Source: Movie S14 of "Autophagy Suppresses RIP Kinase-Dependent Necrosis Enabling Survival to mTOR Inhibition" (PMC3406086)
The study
The authors treat cultured human renal cell carcinoma lines with an mTOR inhibitor (CCI-779, temsirolimus), with chloroquine (CQ, which prevents lysosome acidification and so blocks the breakdown step of autophagy), or with both, and test how the cells respond.

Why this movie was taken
It is one of 16 movies comparing two lines, RCC4 and A498, each with and without the VHL protein, under four conditions: normal growth, CQ, CCI-779, or both drugs. This one shows A498 cells without VHL (the line is VHL-mutant) in 40 µM CQ alone. Single panel, greyscale transmitted light; no fluorescent marker is mentioned. Olympus IX71 inverted microscope with an environmental chamber, one image every 10 min for 30 h (182 frames in the file). The text printed at the top appears to be stage coordinates, not a clock. Scale is not given, and the delay between adding the drug and the first frame is not stated.

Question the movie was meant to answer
How do A498 cells without VHL look and behave over 30 h in CQ alone, including whether they survive, for comparison with the other conditions?

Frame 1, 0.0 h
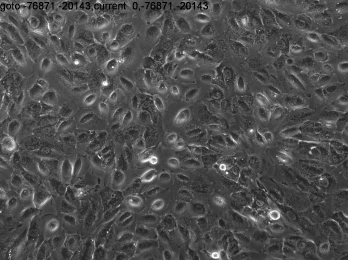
These A498 cells are human kidney carcinoma epithelium that grows as an attached sheet. Without VHL, the ubiquitin ligase that marks HIF-α for destruction is missing; in this line that means HIF-2α, since A498 makes no HIF-1α protein (PMC5007653), so its target genes stay on even in normal oxygen. Like other cells, they recycle worn proteins and organelles by autophagy: autophagosomes enclose the cargo and fuse with lysosomes, whose acid hydrolases digest it. Chloroquine, a weak base, becomes trapped in lysosomes and stalls these last steps. Whether it acts mainly by raising lysosomal pH or by blocking fusion is debated (PMC9701069); in many cell types the lysosomes also swell into vacuoles. The movie asks whether VHL-deficient cells tolerate this block when mTOR is not also inhibited.

At the start the culture looks largely viable. The cells form a nearly confluent, well-spread layer, a mix of flat polygonal and spindle-shaped cells, many with a thicker, oval central region that probably holds the nucleus. Only a scattering are rounded and refractile; these could be in mitosis, loosely attached or dying, and a single frame cannot separate these. Some cells have granular cytoplasm, but large vacuoles are not widespread, and phase-type contrast at this magnification cannot identify autophagosomes or lysosomes. Since the drug delay is unstated, this may not be an untreated baseline.

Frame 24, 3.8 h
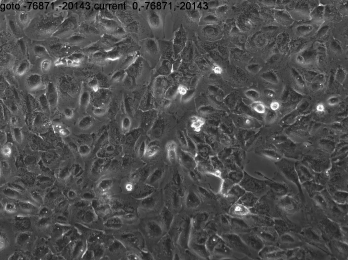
The A498 layer is still dividing under chloroquine while its first cells begin to die. A round cell in the lower right pinches into two by 0.3 h, and cells at the far left and upper right do the same by about 0.5 and 1.3 h. Each pair flattens within an hour, so these cells complete mitosis and their daughters re-adhere.

Near the centre, another cell rounds up and turns refractile by 1.0 h, blebs from about 2.2 h and stays lobulated at 3.8 h without forming two daughters. Cells at the top right and left round up and then blebs cover them at about 2.7 and 3.5 h. That sequence fits apoptosis, in which actomyosin contraction pushes blebs through a weakened cortex. The top-right one then fades to a pale outline by 3.6 h, which suggests membrane failure, though re-spreading could look similar. The number of rounded bodies roughly doubles.

One small rounded cell from the first frame stays rounded for about 3 h, far longer than the dividing cells, so it was probably dying. Survivors remain spread and keep moving. A smooth area opens right of the centre from about 2 h, probably bare substrate, though a very thin lamella could look similar. Large vacuoles are not evident. These losses cannot yet be attributed to chloroquine without the untreated movie.

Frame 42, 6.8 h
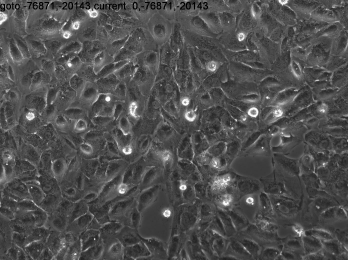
Death is spreading through the A498 layer faster than before, although most cells are still attached. Below the centre, several neighbours contract together between about 3.8 and 4.6 h into a row of refractile bodies; the largest breaks into a broad granular cluster by about 5.6 h that persists at 6.8 h. Left of the centre, a spread cell boils into blebs from about 6.3 h. Contraction then fragmentation again fits apoptosis, and the slow disintegration could include membrane rupture. In the upper right, a cell that stays round until 5.3 h becomes lobed and granular from about 5.5 h without giving two daughters, so it was probably dying. The blebbed central cell instead smooths into a compact ring by about 6.6 h.

Division has not stopped: at the left, one cell becomes two equal spheres by 5.0 h, and both flatten by about 6 h. Right of the centre, an elongated refractile cell becomes a sphere by about 6.3 h, after hours of slow rounding unlike mitosis.

The sheet also loses cover: a second smooth gap opens from about 5.3 h with a rounded cell in it, and the earlier one persists. Survivors keep moving, without widespread large vacuoles. The lysosomal block may be stressing some cells past their limit, but chloroquine can also kill independently of autophagy (PMC5596595), and crowding or handling could contribute.

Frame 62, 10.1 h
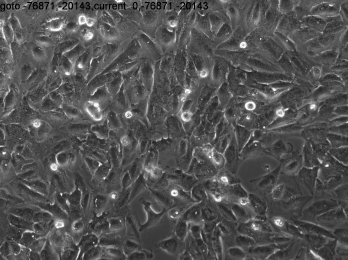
The A498 layer is now doing two things at once: losing cells to slow death and repairing around some losses. At the left, a cell rounds up within about 20 min to an oval, refractile body at 7.3 h, is spherical by about 7.6 h, then shrinks without visibly yielding daughters by 10.1 h. A second rounded cell nearby breaks into a granular cluster by about 8.0 h. Left of the centre, the cell that had been blebbing at 6.6 h compacts to a smooth oval by 7.0 h and stays a small refractile ring to 10.1 h. These sequences fit apoptosis, though membrane integrity is unknown. The large granular remnant below the centre dwindles between about 8.6 and 9.3 h, so its fragments have probably detached, dispersed or been engulfed by neighbours.

Meanwhile, neighbours cover roughly a third of the right-hand gap, and a thin process extends at its margin, so survivors still have the actin protrusion and adhesion needed to fill space. The lower gap does not shrink. A small gap opens above it at about 9.0 h, leaving a concave-edged cell with long arms between the two; it may be stretching in or may have been left behind as its neighbours retracted. Chloroquine has not halted motility, and large vacuoles remain uncommon.

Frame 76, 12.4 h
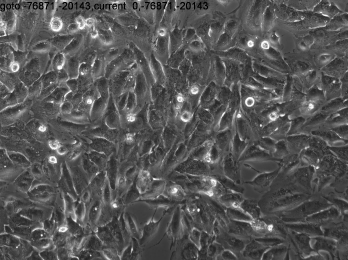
The dying A498 cells now show the fast, active phase of death. The bright-rimmed cell left of centre at 10.1 h bursts into surface blebs by 10.4 h, draws together by 10.9 h and is a small refractile body from 11.3 h. A cell near the top centre follows the same course, rounding by 10.4 h, blebbing by 10.9 h and compacting by about 12 h. Violent blebbing followed by shrinkage fits apoptosis, probably caspase-driven actomyosin contraction followed by loss of water and volume.

More cells are letting go. One at the left rounds by 11.3 h and turns lobed by 12.4 h without clear daughters; cells at the left edge and upper right also round up, but their fate is still open.

Survivors keep repairing: the right-hand gap shrinks around the cell extending into it, and elongated cells bridge the top of the lower gap. Fresh bare patches beside the upper-right rounding cell and below the right-hand gap show that retraction continues. Widespread vacuolation is still absent.

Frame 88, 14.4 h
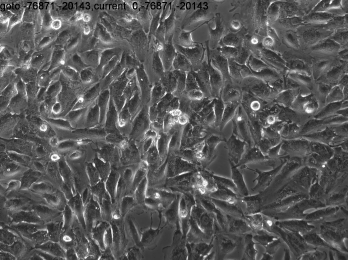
Adhesion is now failing in several places in the A498 layer at once, while survivors keep re-covering other patches. Right of centre, cells pull apart from about 13.4 h and leave a triangular bare area that persists and is still growing at 14.4 h; another opens near the top from about 13.8 h. The taut, concave borders suggest neighbours recoil under actomyosin tension once an attachment gives way. Meanwhile, the patch beside the upper-right rounded cells shrinks steadily and is covered only by about 14.4 h, and a spiky-edged cell still occupies the right-hand gap.

Death also continues. One of those upper-right rounded cells turns dim and granular from about 13.8 h, perhaps because its membrane has ruptured late. The rounded cells near the centre become a lobed cluster by 14.4 h, and a cell beside them draws into a star shape, its fate still open.

The left-edge cell turns angular by 13.4 h and loses its refractile profile by 13.8 h; it may have re-spread, although detachment is possible. Rounding therefore need not mean death.

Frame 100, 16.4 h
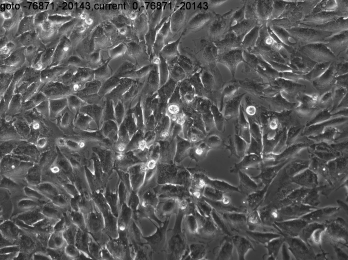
The A498 layer keeps losing attached cells, but loss and repair are still running side by side. Left of the central cluster, the star-shaped cell contracts into a refractile body by 14.8 h and stays lobed to 16.4 h, so it was probably dying. A cell just below it rounds up between 15.1 and 15.4 h and remains rounded. The rounded cell right of centre stays spherical throughout these 2 h; it has now been a sphere for about 10 h without dividing, whereas the cells that divided early here rounded, split and began re-spreading within about an hour. Normal mitosis is therefore excluded, and slow death or prolonged arrest remains.

The triangular gap right of centre roughly doubles, probably because its border cells lose adhesion and recoil under their own tension. Meanwhile, neighbours largely fill the right-hand gap and shrink the lower one to a small oval patch, so protrusion and adhesion still work in many survivors despite chloroquine.

At the left, an oval cell becomes compact and refractile by about 15.1–15.4 h, then dims and flattens by 16.1 h. Re-spreading, possibly after division, or late death could explain this, since no daughters are resolved. Widespread large vacuoles remain absent.

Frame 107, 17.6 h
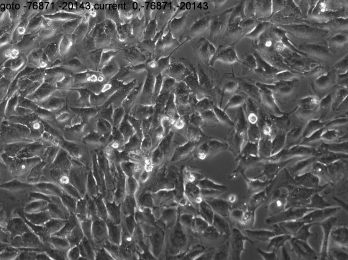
Several A498 cells that had already rounded up now go through the final breakdown, which shows that this rounding led to death. The largest cell of the central cluster is still a bright-rimmed sphere at 16.7 h, turns granular by 16.9 h and has largely dispersed by 17.2 h. So abrupt a loss of refractility after hours of rounding fits late membrane rupture, although detachment of fragments is possible. Below it, the cell that rounded at about 15.1–15.4 h becomes lobed by 17.4–17.6 h without separating into daughters, so it was probably dying too.

Death also starts afresh. Left of the upper centre, a cell turns bubbly by 16.9 h, and that site soon holds a string of refractile bodies and an elongated one, consistent with apoptotic fragmentation beside an older remnant.

Survivors close the lower oval gap by about 17 h, while new bare patches open at the lower right and the triangular gap persists. The spherical cell right of centre has still not divided, making normal mitosis unlikely.

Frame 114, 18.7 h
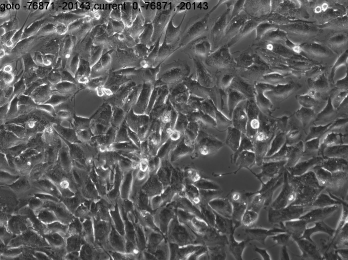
The A498 sheet tears open beside cells that are already dying. Left of the upper centre, a small weak spot next to the string of refractile bodies is barely open at 17.9 h, becomes a broad oval by 18.2 h and rounds into a taut polygonal gap by 18.7 h. Fast opening followed by slow widening suggests recoil of neighbours under actomyosin tension once adhesions failed. Lost contact with the dying cells may have triggered this, although contraction of the border cells alone could suffice.

The bodies at its edge separate into a clump and a lobed pair, continuing the fragmentation. At the upper right edge, an irregular blebbed cell resolves into two refractile bodies by 18.6 h, more likely fragments than daughters given the earlier blebbing. A granular cell below the new gap becomes frothy by 18.7 h, probably dying.

Around the triangular gap, one survivor holds a thin process across bare substrate, either extended or left by retraction. The spherical cell still has not divided.

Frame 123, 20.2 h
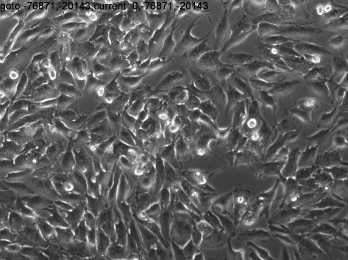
The A498 survivors are now repairing the newest tear while other borders still give way and cells keep dying. The polygonal gap left of the upper centre is largest at about 19.1 h, then shrinks to less than half of that by 20.2 h. Its borders advance smoothly and thinly, which suggests actin-driven lamellae crawling over bare substrate, although tension in the border cells could help draw it closed. The triangular gap right of centre behaves differently: it widens by about a quarter until about 19.7 h. Only then do cells at its border take back part of that space, so retraction and protrusion are nearly balanced there.

Death continues at several stages. The lobed pair beside the closing gap turns granular by 19.7 h and separates into smaller bodies. Above and to its left, a curved cell contracts into an elongated refractile body by 19.9 h. A rounded cell further up becomes a dim granular patch by about 19.6 h, and the central remnant turns broad and frothy, both consistent with late membrane rupture. Chloroquine therefore still leaves many survivors able to migrate.

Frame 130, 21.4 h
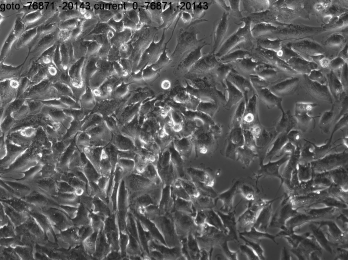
The A498 survivors finish sealing one tear while tension and cell death open others. The polygonal gap left of the upper centre disappears between about 20.6 and 21.0 h as thin cell margins meet, so crawling and renewed contact still work after hours in chloroquine.

Right of centre, a concave-edged cell bridging the top of the triangular gap lets go between about 20.4 and 20.9 h and pulls back toward the central cluster. The bare area extends upward into a channel and grows by nearly half within half an hour, before its other borders begin to advance; recoil under actomyosin tension after adhesion loss is the likely cause.

Above the centre, a sphere appears at 20.4 h where an elongated cell lay at 20.2 h, tightens by 20.6 h and stays undivided on bare substrate. That cell probably detached most of its edge within minutes; mitotic rounding, or a floating cell settling there, remains possible. Near the upper right edge, the refractile pair and a body below it turn dim and granular by about 21.2 h, consistent with late membrane rupture.

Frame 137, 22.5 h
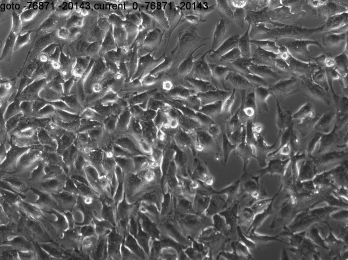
The A498 survivors re-cover the newest bare channel while cells that had already let go move on toward breakdown. Right of centre, the channel that opened upward from the triangular gap fills between about 21.9 and 22.5 h, as cells on both sides spread into it and pointed processes reach down toward the remaining bare area. Protrusion and adhesion therefore still work this late in chloroquine, although a smooth oval gap on the far side of that bridge of cells remains open.

The sphere above the centre keeps a smooth outline until 22.2 h, then becomes knobbly by 22.4–22.5 h. Surface blebbing after about 2 h of rounding, with no division, now favours apoptosis over mitosis. Left of the central cluster, an angular refractile body tightens into a small round one by about 22 h, while debris nearby gives way to a granular sphere by 22.2 h, probably another dying cell or gathered remnants. A cell newly rounded at the top edge has an open fate.

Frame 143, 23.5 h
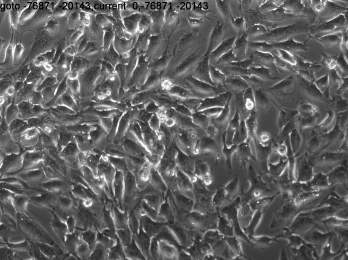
The A498 sheet is still losing individual cells while survivors pull together across bare substrate, so chloroquine has neither spared the culture nor stopped its repair. At the upper left, a rounded cell with a beaded surface holds its shape until about 22.7 h, then splits into several unequal refractile bodies by 22.9–23.0 h, which stay clustered. Unequal pieces with no re-spreading fit apoptotic fragmentation better than division. Nearby, a pair of compact bright bodies turns irregular and partly dim from about 23.0 h, probably late loss of membrane integrity.

The sphere above the centre remains lobed, further supporting death. The long-undivided one right of centre loses its round outline and looks elongated by 23.5 h, perhaps deforming as it dies.

Meanwhile, cells below the triangular gap spread into it from about 23.0 h and leave a much smaller opening, which requires working protrusion and adhesion. A smooth patch widens at the lower left, probably through local retraction. Widespread large vacuoles are still absent.

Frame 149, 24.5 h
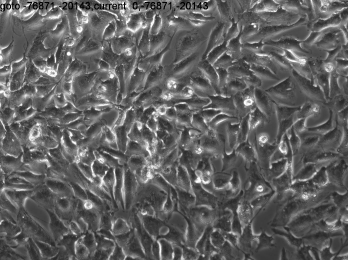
The A498 layer continues to repair itself while rounded cells break down around the repair sites. Left of the upper centre, two refractile bodies merge into a granular clump by about 24.0 h and dim by 24.5 h, consistent with late membrane rupture. A neighbour spreads into a broad flat cell around them from about 23.9 h, covering or perhaps engulfing the remnants.

Below it, a cell contracts to a compact oval by about 24.0 h as a polygonal gap opens beside it, then flattens and elongates by 24.5 h. That recovery suggests temporary loss of adhesion rather than death, although the gap persists.

Survivors largely fill the triangular gap, while another smooth patch opens toward the bottom edge. Above the centre, two more refractile bodies join the lobed sphere by 24.4 h, either fragments or newly rounded neighbours. The long-undivided cell right of centre is round again, so its earlier elongation was transient and does not itself show death.

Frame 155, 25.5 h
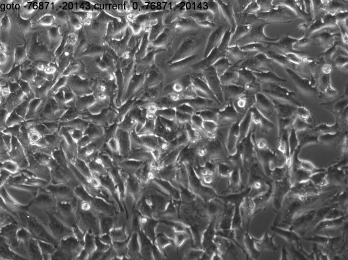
The A498 sheet is now losing cover fastest along its right side. A broad oval gap starts near the right edge between about 24.9 and 25.0 h and keeps enlarging, about fourfold by 25.5 h, alongside a persistent bare area above it. Another opens toward the upper right by 25.4 h. Smooth, concave, bright borders and this steady enlargement suggest neighbours progressively retracting under actomyosin tension, with chloroquine stress, nearby cell death or both weakening adhesion.

Repair continues elsewhere: cells largely re-cover the lower-left patch, although a new one opens just above it.

Above the centre, one of the three refractile bodies flattens or disperses by about 25.2 h, another stays granular, and the largest again looks like a smooth sphere. The lobed outline I took as support for its death may therefore have come partly from attached bodies, so its fate is less certain. Right of centre, the lower rounded cell dims only slightly from about 25.2 h and keeps its ring-like outline, so there is no sign yet of membrane failure.

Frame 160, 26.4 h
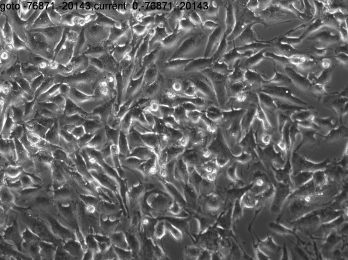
The A498 layer continues to lose committed cells and re-cover patches. Right of centre, the long-undivided cell stays bright and spherical until 25.9 h, then is a dimmer granular clump at 26.0 h and stays so. It had been round for about 19.5 h, with only a brief change of outline; so abrupt a loss after that time without division fits late membrane rupture and makes death its likely fate.

At the lower left, neighbours close the patch between about 25.7 and 26.0 h. The gap toward the lower right instead turns from oval to angular, with a thin process left across it by 26.2 h, perhaps a retraction fibre. Beside it, a speckled cell draws into a compact outline; its inclusions could be swollen lysosomes or engulfed debris, and contrast alone cannot tell.

Below the centre, a smooth-rimmed oval is clear by 26.4 h. Its interior is shaded rather than even like the bare patches elsewhere, so it may be a domed, partly rounded cell, although a small opening between cells or one large vacuole could look similar. The broad right-edge gap peaks at about 25.9–26.0 h and begins to shrink.

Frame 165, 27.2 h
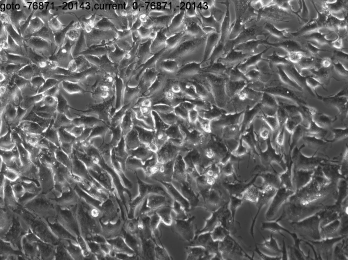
The A498 layer is now re-covering its damaged right side while bare patches open elsewhere, so the turnover between retraction and repair continues this late in chloroquine. Cells spread across most of the broad right-edge gap between about 26.7 and 27.2 h, and the upper-right patch narrows too, which needs working protrusion and adhesion. Meanwhile, gaps widen left of the upper centre and right of centre from about 26.7 h. At the bottom, a bright-edged cell pulls its lobes back and enlarges the bare area, probably through actomyosin tension on failing attachments.

Beside the lower-right gap, the refractile body next to the speckled cell is no longer distinct by 26.9 h, and a frothy granular mass remains. That now favours death with membrane rupture, although engulfment is possible.

A rounded cell just left of and below the sphere above the centre becomes two-part by about 26.9–27.0 h. Similar-sized parts allow division, but blebbing, or two rounded cells coming together, could look the same.

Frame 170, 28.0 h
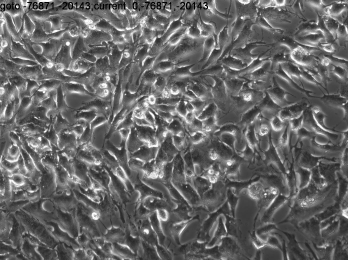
The A498 layer keeps trading retraction for re-covering, while some dying cells now swell instead of shrinking further. At the upper right, a compact refractile body becomes a broad, bright-rimmed bubbly mass by about 27.7 h. Beside the lower-right gap, the frothy remnant likewise rounds into a granular ball by about 27.5 h, with bright bodies next to it. Water entry through a failing membrane, as in secondary necrosis, could explain both, although swollen vacuoles or a neighbour engulfing debris are possible.

Above the centre, one half of the two-part cell stays a smooth sphere while the other looks lobed and dim from about 27.5 h. Such different fates make the division I left open less likely.

Survivors spread across much of the bottom gap, leaving an oval patch, and narrow the one left of the upper centre. Yet a polygonal hole widens left of centre by about 27.7 h, a slit opens below the centre, and bare substrate emerges right of centre, so adhesion still fails locally.

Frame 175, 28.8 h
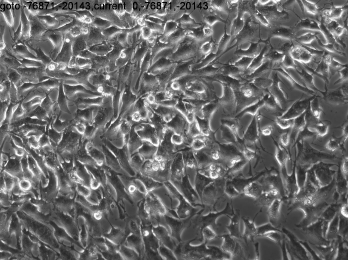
The A498 layer keeps shedding contacts and re-covering them late in chloroquine, and cells are still newly rounding. Below and left of the centre, an elongated, bright-edged cell becomes oval by 28.3 h and a tight sphere by 28.5 h. That means it released most of its attachments within about 20 min; mitotic entry or early apoptosis fits, so its fate is open.

The bright clump below the central cells loosens into a cluster of bubbles by 28.5 h and turns broad and frothy by 28.8 h, consistent with membrane failure, although engulfment is possible. The granular ball beside the lower-right gap also loses its round outline, perhaps because it ruptured after swelling.

Survivors largely cover the bottom oval patch and the holes left of centre, and spread across the foot of the lower-right gap. Just below it, however, another gap opens at about 28.3 h, and bare substrate widens right of centre, so repair only redistributes the losses.

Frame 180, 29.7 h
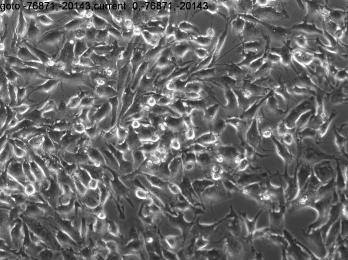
The A498 layer ends this interval as it has behaved throughout: some cells break down while attached survivors retract, move and re-cover bare substrate. Below and left of the centre, the cell that rounded at 28.5 h turns oval from about 29.2 h and is an elongated, bright-edged body by 29.7 h. No daughters are resolved, so it probably began to re-spread after briefly losing adhesion, although deformation before death is possible.

Beside it, a broad granular cell draws into a smaller, lumpy mass by about 29.3–29.5 h, probably dying, while an elongated neighbour covers the adjacent oval gap. The frothy central cluster loses its distinct bright bubbles by 29.5 h, consistent with continued membrane failure.

Cells also re-cover the newest bottom gap, yet bare patches open near the top and left of the upper centre, and the lower-right one widens. Thus many cells tolerate nearly 30 h of filming in chloroquine; attributing the scattered deaths to it still requires the untreated movie.

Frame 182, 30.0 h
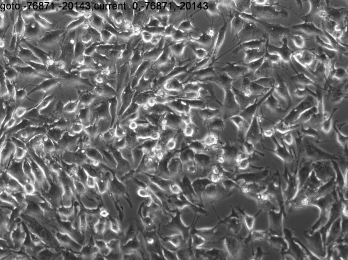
The A498 layer ends the movie still losing cells one at a time while its survivors remain attached and mobile. Right of the central cluster, a spread, bright-edged cell contracts and turns speckled by 29.8 h, then is a knobbly refractile body by 30.0 h. So rapid a loss of attachment with surface lobing fits early apoptosis, although its fate lies beyond the movie. The frothy central mass separates into a few smaller bodies, probably as its remnants detach or disperse.

Below and left of the centre, the cell I thought was re-spreading draws back into a compact, rounded shape by 30.0 h, so recovery is no longer the better reading. Nearby, a survivor extends arms across a small bare patch and largely covers it, while the larger lower-right gaps persist.

Most of these VHL-deficient cells thus outlast 30 h of filming in chloroquine, without obvious widespread vacuolation. Transmitted light cannot show how completely autophagy is blocked, and the no-drug movie must set the background death rate.

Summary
A498 cells form an attached carcinoma sheet whose lysosomes normally digest autophagic cargo; chloroquine should block that process. At 0 h the VHL-deficient cells are mostly flat and nearly confluent, and some still divide: three divisions finish by about 1.3 h and another at about 5.0 h. Death starts alongside. By about 2.2 h one rounded cell is blebbing, and rounded bodies rise from about 5 per field to nearly 20 by 6 h, then stay at about 11–19. Many fit apoptosis: contraction, blebbing, and compaction or fragmentation, with some remnants later turning dim and frothy, probably as membranes rupture.

From about 2 h the sheet also opens gaps, which enlarge over tens of minutes to hours, probably because neighbours retract under actomyosin tension as adhesions fail. Survivors repeatedly re-cover them: the polygonal tear that opened at 18.1 h and peaked at 19.1 h was closed by 21.0 h, and the right-edge gap that peaked near 25.9 h was mostly covered by 27.2 h. The triangular gap widened from 13.4 h to about 20.9 h before it shrank. Meanwhile, the population shifts from flat polygons toward narrower, angular, bright-edged cells. At 30 h most of the field is still occupied by attached cells, but gaps, remnants and newly rounding cells persist.

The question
Most A498 cells without VHL appear to survive 30 h of filming in 40 µM chloroquine. They remain attached and motile, but become narrower and more retracted, with scattered deaths and unstable coverage. The 0.0, 14.4 and 30.0 h frames show this outcome; 16.7–17.2 h and 25.9–26.0 h show late breakdown of rounded cells, and 19.1–21.0 h shows repair.

The matched movies place this outcome between two extremes. In the no-drug A498 movie, rounded bodies stay at about 4–9 per field, and the few starting gaps have essentially closed by about 14 h, leaving a packed sheet. With chloroquine plus CCI-779, the sheet breaks up and more than half the field is bare by 30 h. Chloroquine alone therefore adds rounding and loosens the sheet, without collapse. Each condition is one field with its own starting density, cells enter and leave, no viability marker is present, and late rounded cells have open fates. None of these movies shows how far autophagy was blocked, and chloroquine can kill independently of autophagy (PMC5596595). VHL's contribution needs the VHL-expressing movies.

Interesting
1. The whole layer becomes narrower and brighter-edged between 0.0 and 14.4 h, and more so by 30 h. Untreated cells also gain bright borders as they crowd, but less strongly, and they form a closed cobblestone instead of pulling apart. Chloroquine might impair integrin recycling or raise contractility. I am confident of the shape change, not the cause. Image paxillin and surface integrins at matched density, and test low-dose blebbistatin.

2. A cell right of centre rounds slowly from an elongated shape, is a sphere by 6.3 h and stays round for about 19.5 h without dividing, then abruptly dims at 26.0 h. Dividing cells here rounded, split and began re-spreading within about an hour, so slow death after detachment fits better than mitotic arrest, which remains possible. Film H2B-GFP with caspase-3/7 and propidium iodide reporters.

3. Frothy remnants linger among survivors, and a neighbour spreads around one at 23.9–24.5 h. Neighbours may engulf corpses but digest them poorly when lysosomes fail. Confidence is low, because overlap could look the same. Feed labelled apoptotic bodies, image LAMP1 in three dimensions, and measure their degradation with and without chloroquine.

